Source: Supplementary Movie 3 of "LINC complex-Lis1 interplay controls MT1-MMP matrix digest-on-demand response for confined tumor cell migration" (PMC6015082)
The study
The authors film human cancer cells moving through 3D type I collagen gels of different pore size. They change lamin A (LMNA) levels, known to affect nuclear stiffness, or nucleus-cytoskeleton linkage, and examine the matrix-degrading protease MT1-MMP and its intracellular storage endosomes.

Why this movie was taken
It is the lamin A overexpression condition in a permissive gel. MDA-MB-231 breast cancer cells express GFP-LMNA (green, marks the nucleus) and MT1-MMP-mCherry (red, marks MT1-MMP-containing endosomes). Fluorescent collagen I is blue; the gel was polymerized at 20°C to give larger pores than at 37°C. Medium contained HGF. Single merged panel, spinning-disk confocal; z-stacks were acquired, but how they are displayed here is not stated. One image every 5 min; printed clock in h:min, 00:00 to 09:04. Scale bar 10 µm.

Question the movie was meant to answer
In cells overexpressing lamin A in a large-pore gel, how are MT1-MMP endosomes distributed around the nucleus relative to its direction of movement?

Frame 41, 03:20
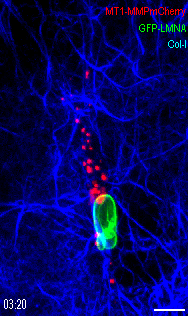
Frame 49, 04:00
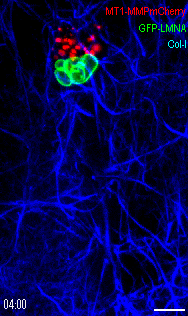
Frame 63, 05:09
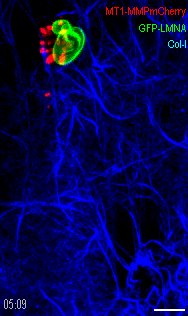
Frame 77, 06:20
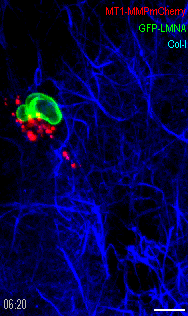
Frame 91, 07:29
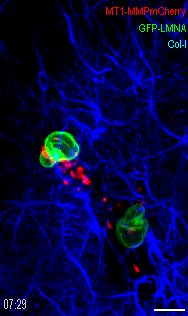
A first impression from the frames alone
MT1-MMP endosomes move to the future front before the nucleus reverses, and a weaker version occurs in the first turn. Seen: from 04:54 single puncta appear behind a nucleus that has nearly stopped. By 05:24 to 05:40 they form a file more than 20 µm long toward the side the nucleus will later move to, and the nucleus makes its main backward move only after that. The first reversal (frames 16 to 20) has the same order but near the 5 min sampling limit. Known: microtubule motors carry these endosomes, and their anterior position during confined movement is the subject of the study. Inference: endosome position may report a polarity decision before the nucleus acts on it, which goes beyond endosomes being kept ahead of a moving nucleus. They may instead passively fill a new protrusion or follow the centrosome. The onset leads by tens of minutes in the second reversal.

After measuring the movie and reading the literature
Enzyme vesicles cross over before nucleus dashes back
In one of six cell reversals examined, most vesicles carrying a collagen-cutting enzyme clearly crossed to the new front (about half an hour) before the nucleus dashed that way; in the paper's control movie the nucleus turned first and most vesicles followed about an hour later.

The general claim fails first: a clear bulk-endosome lead appears in 1 of 6 reversals examined, and the tests needed for a polarity signal (many reversals, centrosome and membrane markers, motor block) cannot be run on these movies.

What is seen. The cell travels up the field, slows near the top edge, and returns along its track. After frame 51 the endosomes, previously ahead, scatter around the nucleus. Single puncta appear on the track side at frames 59-60. At frame 64 the bulk follows: the share more than 6 µm on that side goes from 5 % to 48 %, then 73 % by frame 70, in a file reaching 35 µm. The nucleus creeps back 5.5 µm beforehand, is still for 30 min, then dashes 21 µm in 15 min. Bulk endosomes lead the dash by about 30 min, but not the earlier creep. Over frames 9-95 offset correlates best with nuclear velocity 10-20 min later (r = 0.75, p = 0.024, one cell); frames 17-60 alone are not significant (p = 0.24). The first turn's lead is within two frames.

What goes against the interpretation. Extend-then-dash also occurs without a reversal at frames 29-46, and isolated rearward puncta occur without one. In control Movie 1 the nucleus turns at frame 65 and runs back from 77 with most endosomes on its old front; their centroid crosses only at 89-90, after 20 µm. Only pioneer puncta precede the run. In Movie 5 (DN-KASH) endosomes cross after the nucleus in both turns, and in Movie 6 (siLis1) they end up behind it, by rough tracking; these perturb nuclear linkage, so Movie 1 is the only unperturbed comparison.

Best reading, inferred: a protrusion forms toward the old track, microtubule-borne endosomes enter it, and the bulky nucleus is pulled in later. No marker shows the protrusion, microtubules or centrosome, and collagen gave no clear early pull. A centrosome that moves first is compatible.

The paper shows this U-turn in Fig. 2g, including 05:20 and 05:49 with endosomes on the new side, but what I read reports pooled angles, no timing. Nearest opened work: the Golgi enters the leading process before the nucleus in neurons; confined MDA-MB-231 reversals with transporter redistribution are also known. New is only the same order for MT1-MMP endosomes at one reversal in one lamin A overexpressing cell.

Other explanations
1. Endosome position reports or sets the polarity decision before the nucleus acts: about 8 %. Needs a lead across many reversals; clear in 1 of 6. For: 30 min bulk lead, r = 0.75. Against: Movie 1 nucleus reverses with most endosomes on its old front; Movies 5 and 6 also lag; nuclear creep precedes the bulk switch in the main movie; frames 17-60 correlation not significant.

2. Centrosome swings first and carries the endosomes: about 25 %, compatible with the best explanation. For: abrupt bulk switch at frames 63-66; centrosome-centred distribution in the paper. Against: first puncta are single and distal. Untested: centrosome not imaged.

3. Passive repositioning by nuclear rotation or lobe change, or top-edge cut-off of forward endosomes: about 6 %. For: nucleus rotates at frames 58-66 and touched the edge earlier. Against: puncta travel over 30 µm away while the nucleus is still.

4. Puncta belong to the second cell: about 1 %. They emerge at nucleus 1 and move outward.

Left-behind tail puncta can explain single puncta, not the shift of most of the signal.

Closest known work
NEAREST OPENED: PMC4289176 (passages). In migrating cerebellar granule neurons the Golgi, like the centrosome, moves into the leading process before the nucleus, in a two-stroke cycle. Same order; differs in cell type, organelle, and no reversal in the passages read. Left as new: the same order for MT1-MMP endosomes at one reversal of one lamin A overexpressing cancer cell.

PMC6015082 (opened, source): same cell and endosomes; no time order.

PMC9576788 (passages opened): confined MDA-MB-231 cells reversing after optogenetic or osmotic stimulation with SWELL1 and NHE1 redistribution; halt at equal SWELL1, reversal with further front enrichment. Same cell line and reversal; differs in being induced and about membrane transporters.

PMC7153896 (abstract only): cells on microlanes depolarize, then repolarize after a delay. PMC9355896 (abstract only): kinesins transport MT1-MMP vesicles. No paper found on MT1-MMP endosome timing at reversals; the search was limited.

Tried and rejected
- Field drift as the cause: rejected.
- Second-cell origin of the puncta: rejected.
- First turn as clear support: not accepted; lead 0-10 min, cluster beside the nucleus.
- Isolated rearward puncta as a specific predictor: rejected.
- Bulk lead as a general rule: rejected, 1 clear of 6 reversals.
- Early collagen pulling: inconclusive.
- Correlation in frames 17-60: not significant, p = 0.24. Surrogate test for the second-reversal window failed to run.
- Movie 1 cross-correlation peaks at the edge of the lag range (-90 min, r = 0.91): it supports lag in sign, not a delay value. Old-front endosomes are partly cut off by the bottom edge there, which would make the lag look shorter.
- Movie 5 and 6 automated tracking is rough; used only for order.
- Not run: acute motor block, centrosome or membrane imaging, many-cell statistics (no such data).

